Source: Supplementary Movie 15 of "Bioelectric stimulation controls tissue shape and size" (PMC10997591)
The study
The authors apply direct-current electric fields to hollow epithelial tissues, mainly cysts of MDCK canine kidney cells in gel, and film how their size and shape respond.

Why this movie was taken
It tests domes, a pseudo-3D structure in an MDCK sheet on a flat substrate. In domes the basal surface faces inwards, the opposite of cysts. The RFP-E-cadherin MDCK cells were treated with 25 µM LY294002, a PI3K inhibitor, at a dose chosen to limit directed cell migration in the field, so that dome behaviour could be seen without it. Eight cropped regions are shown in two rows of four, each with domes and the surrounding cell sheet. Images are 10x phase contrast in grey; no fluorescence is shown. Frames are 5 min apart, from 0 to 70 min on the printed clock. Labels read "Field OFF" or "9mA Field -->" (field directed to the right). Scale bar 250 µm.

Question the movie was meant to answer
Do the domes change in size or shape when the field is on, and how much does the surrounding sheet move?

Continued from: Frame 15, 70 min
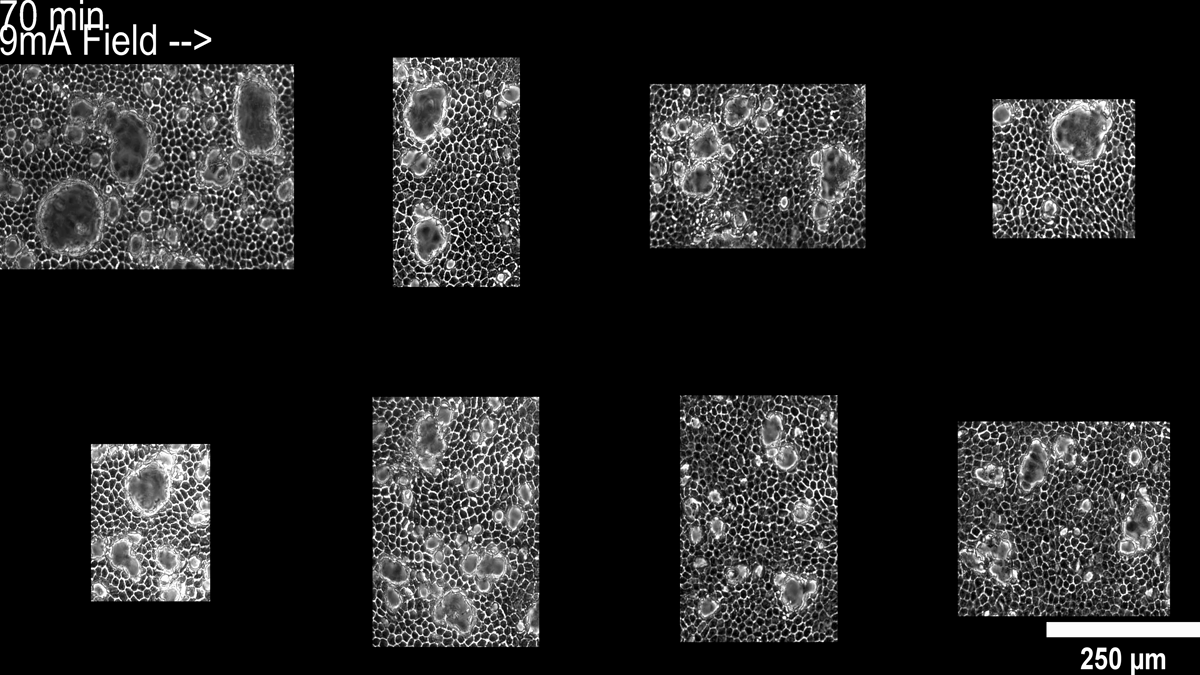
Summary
MDCK domes are fluid blisters trapped under a sealed epithelium. In other work, transport from the apical to the basal side collects fluid that peels the sheet from the substrate (PMC10690596), and dome pressure depends on ion channels (PMC6934680). With the field off (0–50 min), the largest domes kept their outlines, so pumping and leakage were roughly balanced. Several medium domes slackened, some to about half their footprint, while a few small blisters rose, notably beside the puckered patch. One paired dome lost its internal partition by 20 min.

The field came on between 50 and 55 min. Responses were still mixed at 60 min. By 65 min many small and medium domes had widened together, several doubling in footprint within five minutes, and at 70 min they were smoother, with a few new blisters. Fluid was probably accumulating beneath the sheet. The biggest blister barely widened, though the formerly paired dome grew by over a third. Cell borders remained continuous, consistent with an intact barrier. Field-driven ion transport with water following is the likely mechanism, but it was not measured.

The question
Largely answered for size: many domes inflate with the field on, so compare 60 min with 65 and 70 min. The clearest cases are the crumpled strip that opens into a dome and the domes below the puckered patch. The response is uneven, and some growth refills domes that had slackened since 0 min. No consistent stretch along the field is visible. The sheet shows no rightward flow, at most about 2 µm in the last 10 min. That is weak evidence about migration: in the companion untreated sheet (Supplementary Movie 13) cells had moved only 1–2 µm by the same stage, reaching over 20 µm/h after an hour. This movie has no field-free continuation, matched untreated sheet or height measurement.

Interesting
First, the response has opposite signs in the two conditions. In Supplementary Movie 13 untreated domes shrink within 10–20 min of field as migration starts, nearly vanish over hours, and return after the field stops; here, with PI3K inhibited, domes swell. Migration may tear or drain domes and mask transport-driven filling. The contrast is clear, its cause unsure: LY294002 also alters other PI3K functions, possibly sodium uptake. Block migration by another route, and compare drugged and undrugged domes in one chamber.

Second, slackened domes refill where they stood, such as the right-hand dome in the last region, round at 0 min, irregular at 20–45 min and fuller at 70 min. Detached patches may reattach weakly, predisposing those sites to inflate. Moderately sure of the refilling, unsure of the cause; image basal adhesions and measure traction through deflation and refilling.

Third, shared swelling appears only after roughly 10 min of field and then quickly, and neighbouring pockets meet. Fluid may accumulate until roofs tighten and margins peel suddenly. A confocal section in Supplementary Movie 14 shows flat sheet rising into two domes that join during stimulation, which supports peeling and fusion. The delay is limited by 5-min sampling; fast height imaging with ouabain or channel inhibitors, and dye injected into one pocket, would test it.

